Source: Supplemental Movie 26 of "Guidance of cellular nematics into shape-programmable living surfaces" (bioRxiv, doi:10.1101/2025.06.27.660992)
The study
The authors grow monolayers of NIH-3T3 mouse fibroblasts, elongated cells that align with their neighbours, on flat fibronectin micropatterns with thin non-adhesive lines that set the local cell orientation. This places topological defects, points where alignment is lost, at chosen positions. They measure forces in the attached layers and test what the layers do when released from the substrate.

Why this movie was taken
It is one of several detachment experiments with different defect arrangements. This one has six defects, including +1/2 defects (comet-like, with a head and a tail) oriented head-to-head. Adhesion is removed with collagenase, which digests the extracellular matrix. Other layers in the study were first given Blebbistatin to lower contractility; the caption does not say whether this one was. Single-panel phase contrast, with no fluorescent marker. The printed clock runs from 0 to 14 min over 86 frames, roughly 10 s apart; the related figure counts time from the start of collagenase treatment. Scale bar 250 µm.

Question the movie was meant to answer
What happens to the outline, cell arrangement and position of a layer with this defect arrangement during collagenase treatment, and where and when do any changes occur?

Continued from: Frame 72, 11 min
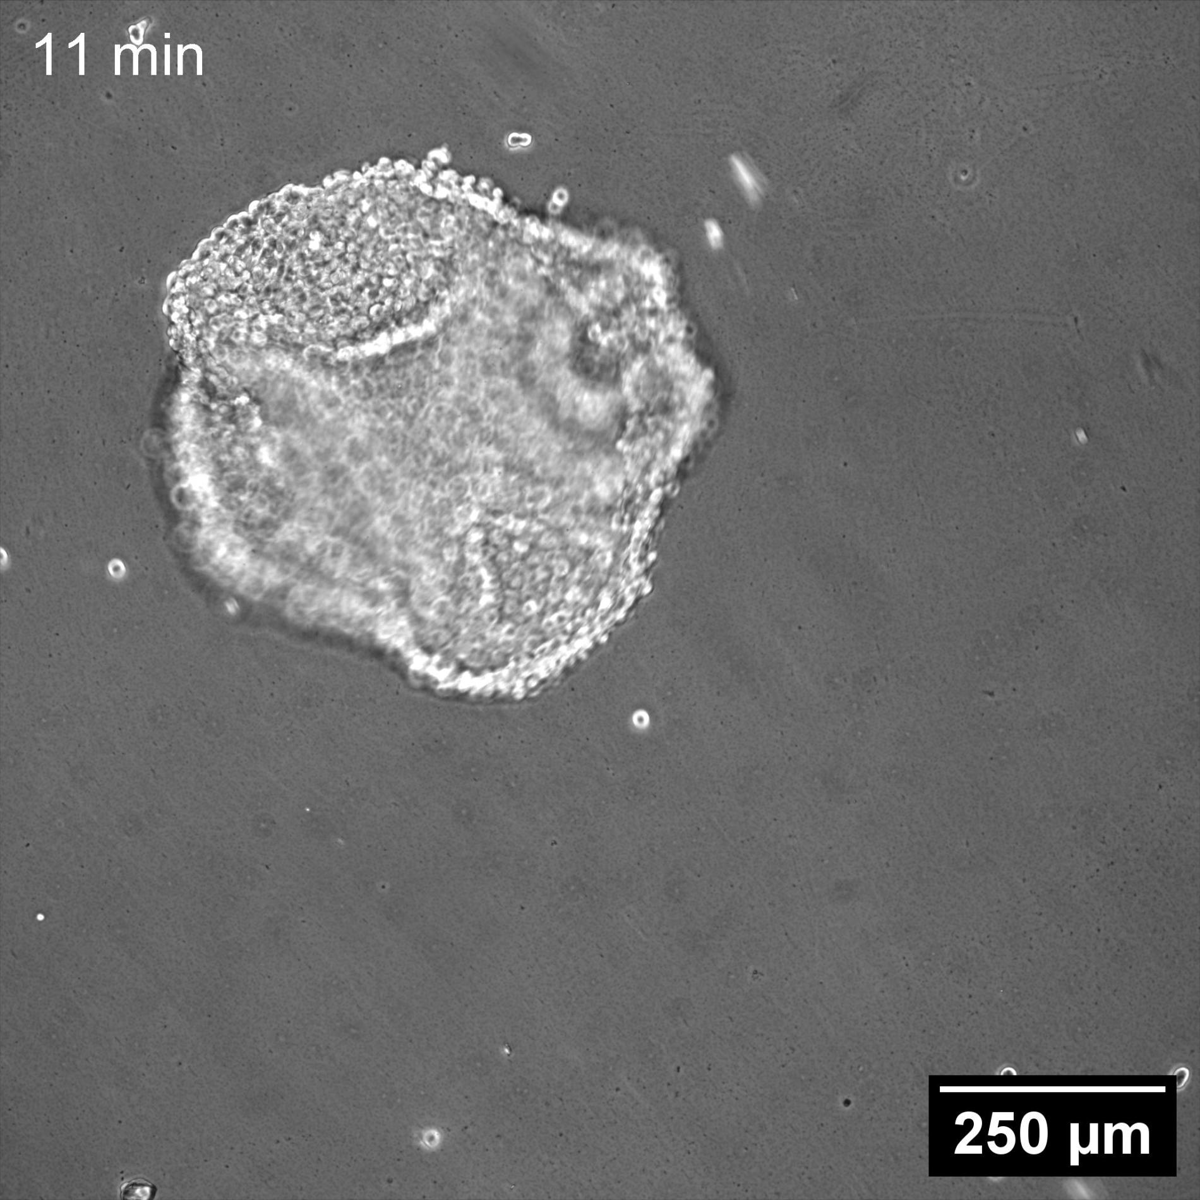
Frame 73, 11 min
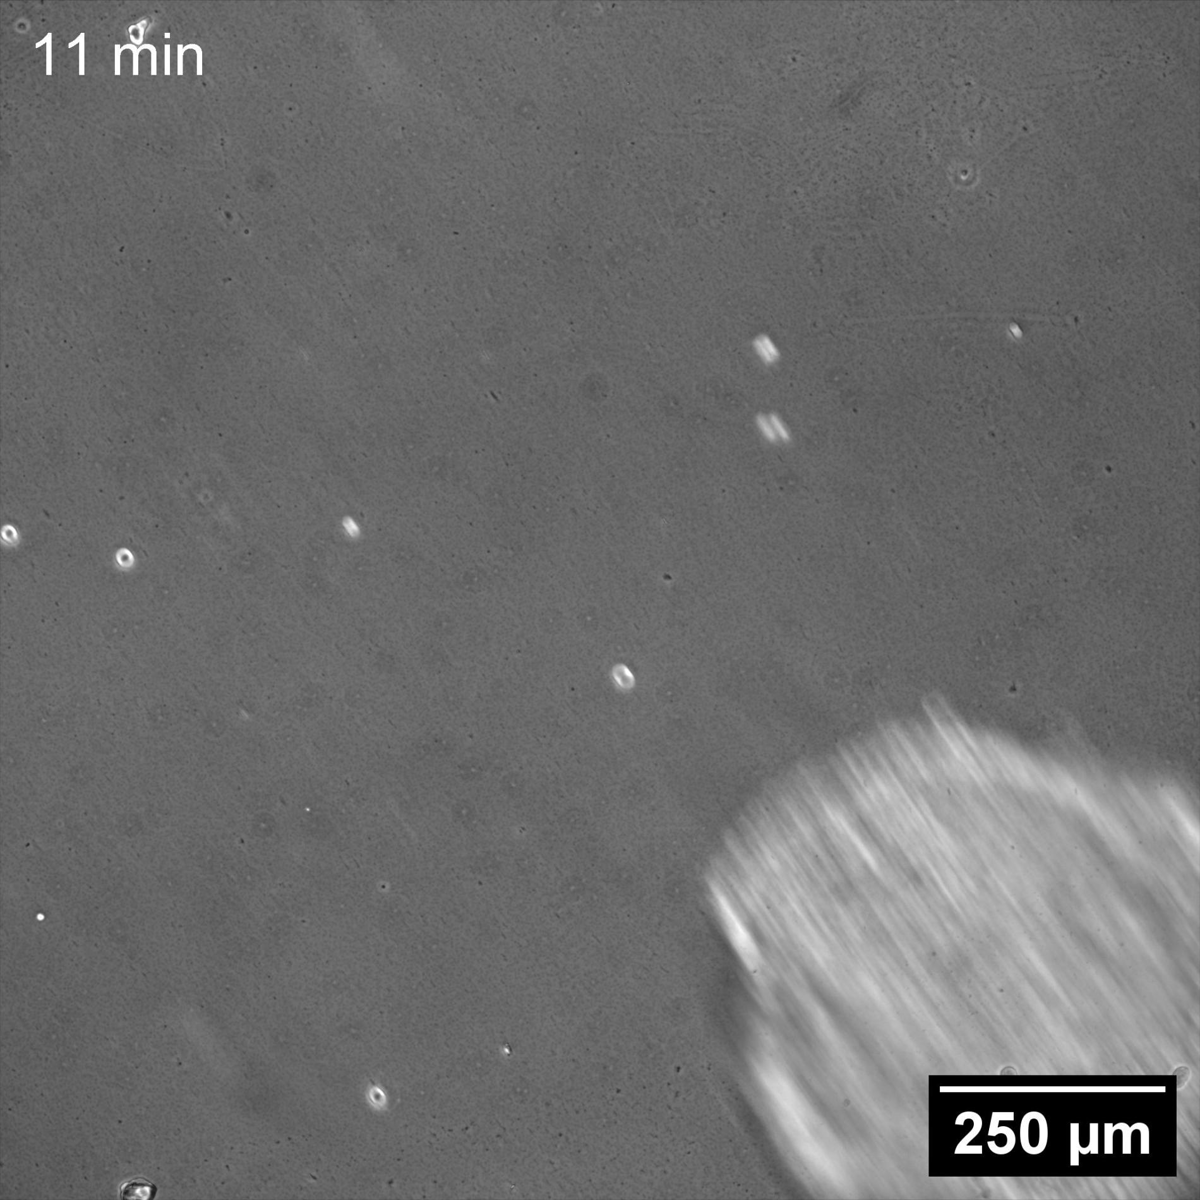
The fibroblast sheet has lost its last anchorage and is being carried away whole. Within the same clock minute it travels roughly 850 µm, away from the former upper-island hinge and past the lower side of its old site. Marks on the substrate stay put, so the layer itself is moving. This is far too fast for migration or contraction. Medium flow is the likely driver, since loose cells are smeared along the same direction. Their smears are shorter than the sheet's streaks, perhaps because the sheet has lifted into faster flow.

The vacated site keeps no attached patch or torn remnant, which supports the hinge having been residual adhesion that finally failed. The visible part of the sheet remains one piece, so cell-cell contacts, and perhaps some remaining matrix, outlast substrate attachment. This fits collagenase cutting collagen rather than cadherins.

Motion blur hides the folds and domes, so this jump says nothing about further shape change or the defects.

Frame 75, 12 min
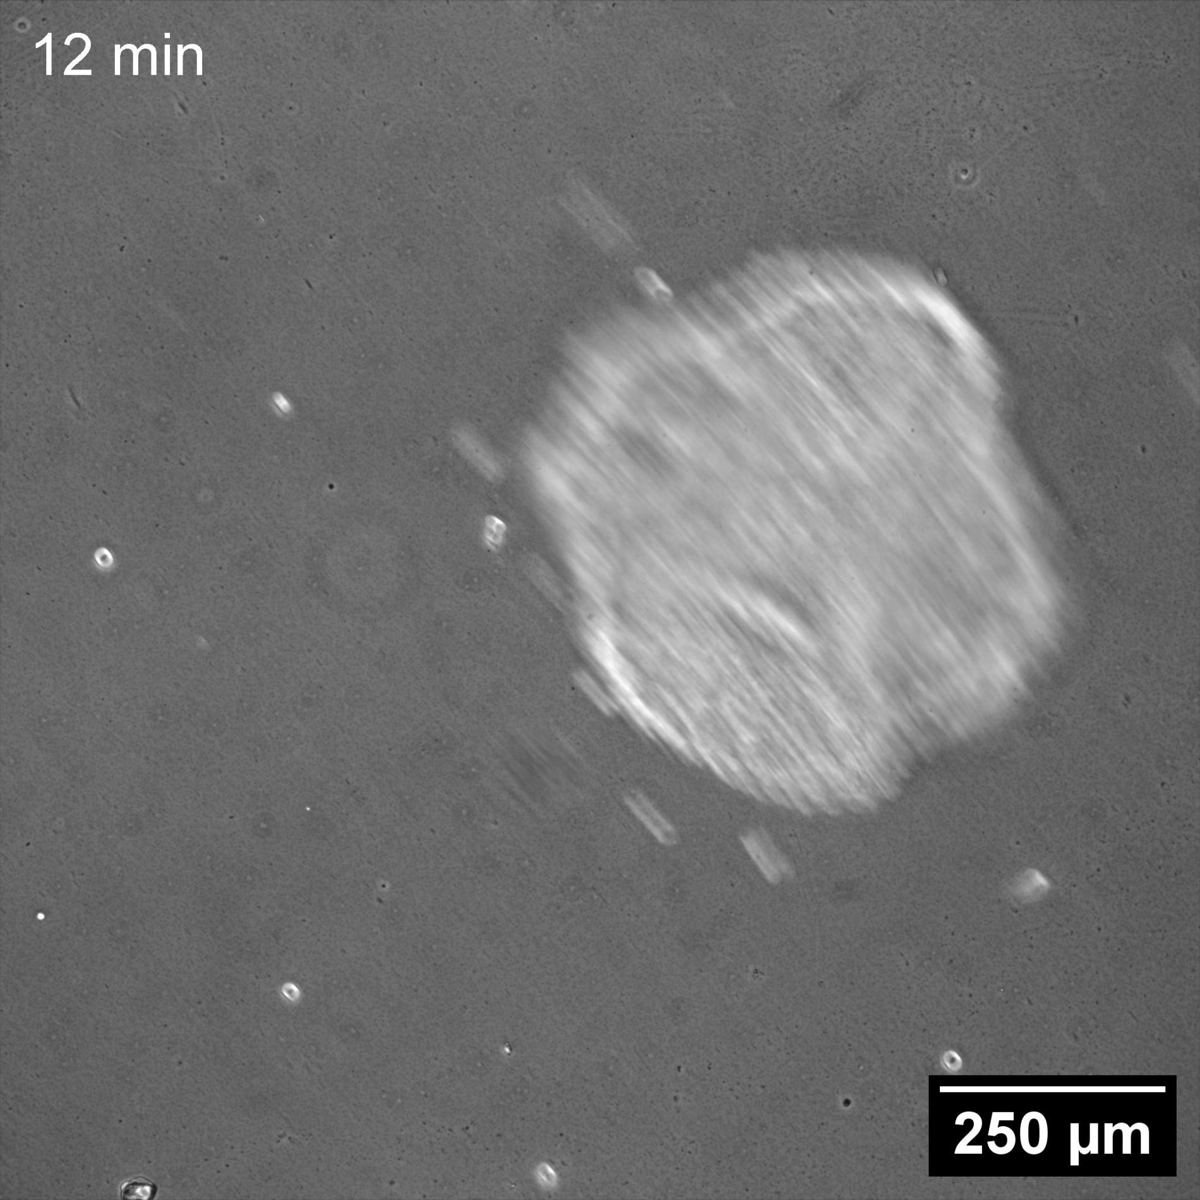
The freed fibroblast sheet is now a floating, self-supporting tissue, and it has turned as it came loose. Its outline and folds match those it had just before departure once they are rotated by about 130°, without being flipped over. Flow meanwhile carries it back across the field by roughly 500 µm in about 20 s, at similar speed in both steps. Loose cells drift the same way at perhaps a third of that rate, which supports shared medium flow, with the sheet riding higher where the flow is probably faster. Streaking within single exposures suggests it also sloshes between frames. Nothing shows it reattaching.

With the whole outline back in view, the layer is confirmed to have left in one piece, so cell-cell cohesion still holds. It stays about 600 µm across, with no further contraction resolvable through the blur. The match lets the lobes be named: the lobe bounded by the curved crease is the former upper island, the hinge, and the notch beside it borders the near whorl. Parts of the margin remain bright and probably curled. The folded shape, with lobes set out by the original whorls and trefoils, therefore outlasts anchorage.

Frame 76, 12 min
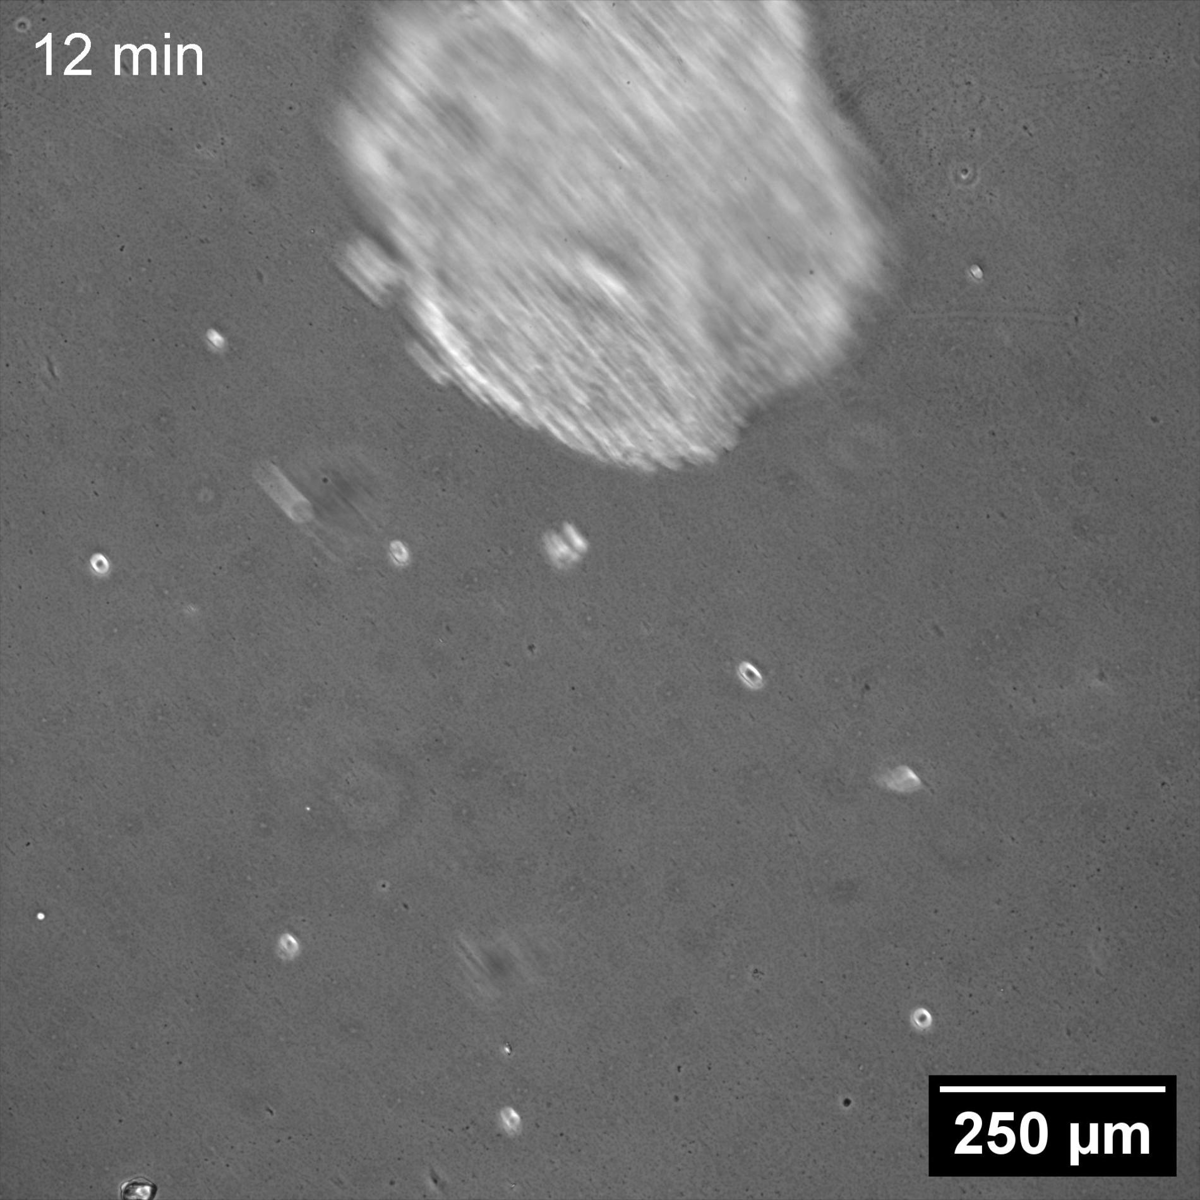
The floating fibroblast sheet is being carried onward as a nearly rigid body, with no new contraction that I can resolve. Within the same clock minute it moves roughly 420 µm, passing beside its old site, and begins to leave the field on the upper side. The curved crease, the notch between lobes and the bright border all shift by nearly the same vector, so the visible part neither reshapes nor turns by more than a few degrees. The stored tension has probably been spent or is now balanced within the tissue, as cell-cell contacts hold the folds without the substrate.

Loose cells drift the same way but over only about 50–185 µm, supporting flow that is faster away from the substrate. The cells' streaks lie at an angle to the sheet's net path, so back-and-forth sloshing probably adds to the drift. A small clump accompanies the sheet's margin, but its origin is unclear. Cell orientation, and so the defects themselves, cannot be read through the blur.

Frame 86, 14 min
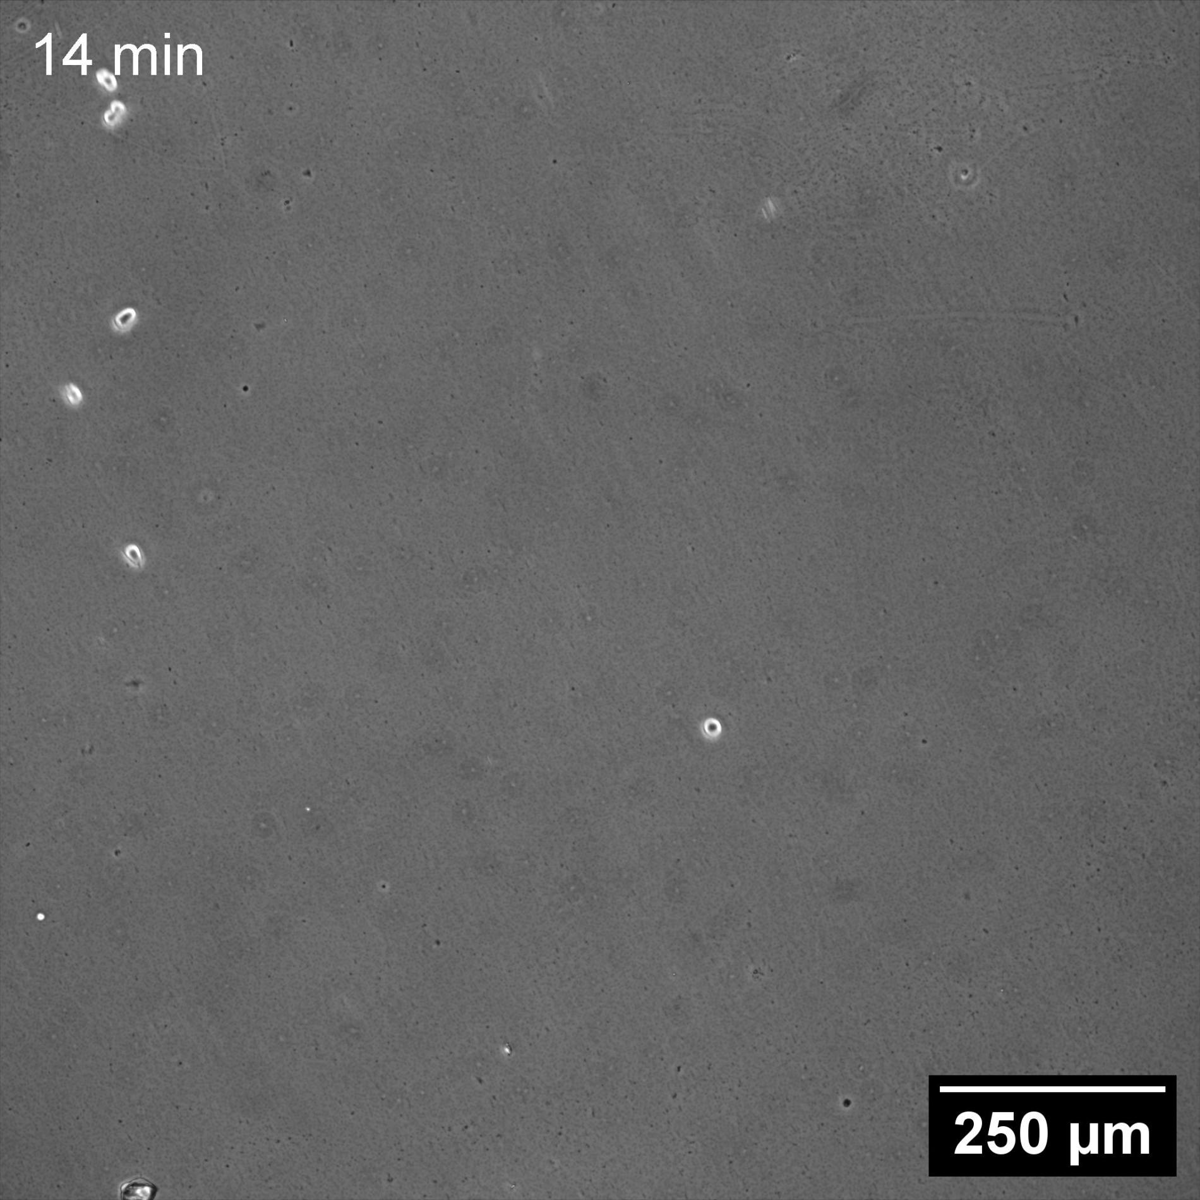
The fibroblast sheet is now fully detached and drifts out over the upper side of its old site. It leaves over about 30 s, but not for good at first. At clock 13 min a streaked, lobed edge about 500 µm wide reaches some 200 µm back into the field and is gone 10 s later; late in that minute a smaller arc of tissue, about 350 µm wide, dips in and leaves again. The first is nearly as wide as the whole sheet, so both are probably the same sheet sloshing with the medium near the edge of view, though a separate fragment cannot be excluded for the second. None of this shows regained attachment.

No spread fibroblasts remain on the vacated substrate, which indicates that anchorage failed across the whole layer while cell-cell cohesion held most of it together. The few cells left are single or paired, rounded and drifting, mostly toward the near-whorl side. They move at different speeds and slow toward the end, in one case from about 55 to 20 µm per 10 s, as expected if the disturbance of the medium is dying away. None visibly re-spreads. With the sheet out of view, its final fold pattern and any later contraction remain unknown.

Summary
Fibroblasts in this layer align with their neighbours and carry actomyosin tension, which substrate adhesion balances. Collagenase removes that balance. The outline held until nearly 5 min, but from the first minute the two head-to-head +1/2 defects slid away from the waist toward their own tails, about 8 µm each by 1 min; the far one then sped up and stretched the cells beside the waist. At about 5 min one end recoiled roughly 100 µm within 10 s, and by 6 min both ends had, so shortening was mainly along the long axis, where flank cells point. NIH-3T3 sheets on striped substrates also shrink more along the cells than across them (PMC13274700). During minute 6 both flanks beside the far whorl let go and the two whorls, each read as a pair of +1/2 defects, began to buckle. From 7 to 9 min they became ringed bulges, probably because circling cells contract like hoops, while the margin thickened and curled. Projected area roughly halved between the 6 and 8 min frames and fell by about four fifths in all before departure, partly through folding. From 10 min the remaining flat cells rounded and the outline became lobed. At 11 min the last anchorage, on one flank, failed and medium flow carried the sheet off, largely in one piece. It turned by about 130°, crossed the field at 12 min with its folds intact, dipped back in at 13 min, and left only loose cells by 14 min.

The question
The movie answers this partly. Outline and position are clear: a long oval at 0 min, a rounder, retracted layer at 6 min, a compact folded one at 8 min, departure at 11 min and an empty site at 14 min. The first change is internal, at the inner +1/2 heads, minutes before the edge moves. The cell arrangement deforms with the tissue at first. At 6 min whorls, waist and trefoils are recognisable. By 8 min two sets of concentric creases mark the whorls, including the head-to-head +1/2 ends, while cells near the waist and former −1/2 defects are flatter and polygonal. The association with defects is visible, but the cause is not proven: phase contrast gives no height or stress, Blebbistatin use is unspecified, there is no pre-treatment record, and blur hides the final shape. A companion layer with six differently arranged defects shrank on a similar timescale but folded at its corners and edges without paired rings, which favours a role for the arrangement.

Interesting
1. The layer made two bulges, not one per +1/2 defect. Closely spaced defects may act together as one contractile ring. The study's own simulation of this arrangement also starts with one bulge per whorl. I am confident of the count, less of the reason. Varying defect spacing, with confocal height maps, would test it.

2. Release was uneven: the inner heads slipped first and unequally, one end let go before the other, and one flank beside the near whorl held until about 11 min. Defect-set tension, local matrix or uneven enzyme exposure could decide this. The tailward slip fits the flow at +1/2 cores in contractile myoblast layers (PMC10019763). I am confident of the order, moderately sure that residual adhesion existed on the flank, but not of what caused it. Repeats with rotated patterns, collagen and paxillin imaging, and traction maps from before treatment would separate these explanations.

3. Many cells became short and polygonal within minutes, yet creases kept following the original whorls, and the folded outline survived detachment. The folds may store the orientation pattern after cell shape loses it, perhaps through actin cables or matrix. This is tentative, since tilt also foreshortens cells. Live actin imaging in three dimensions, with Blebbistatin added after folding, would show whether active tension maintains the folds.

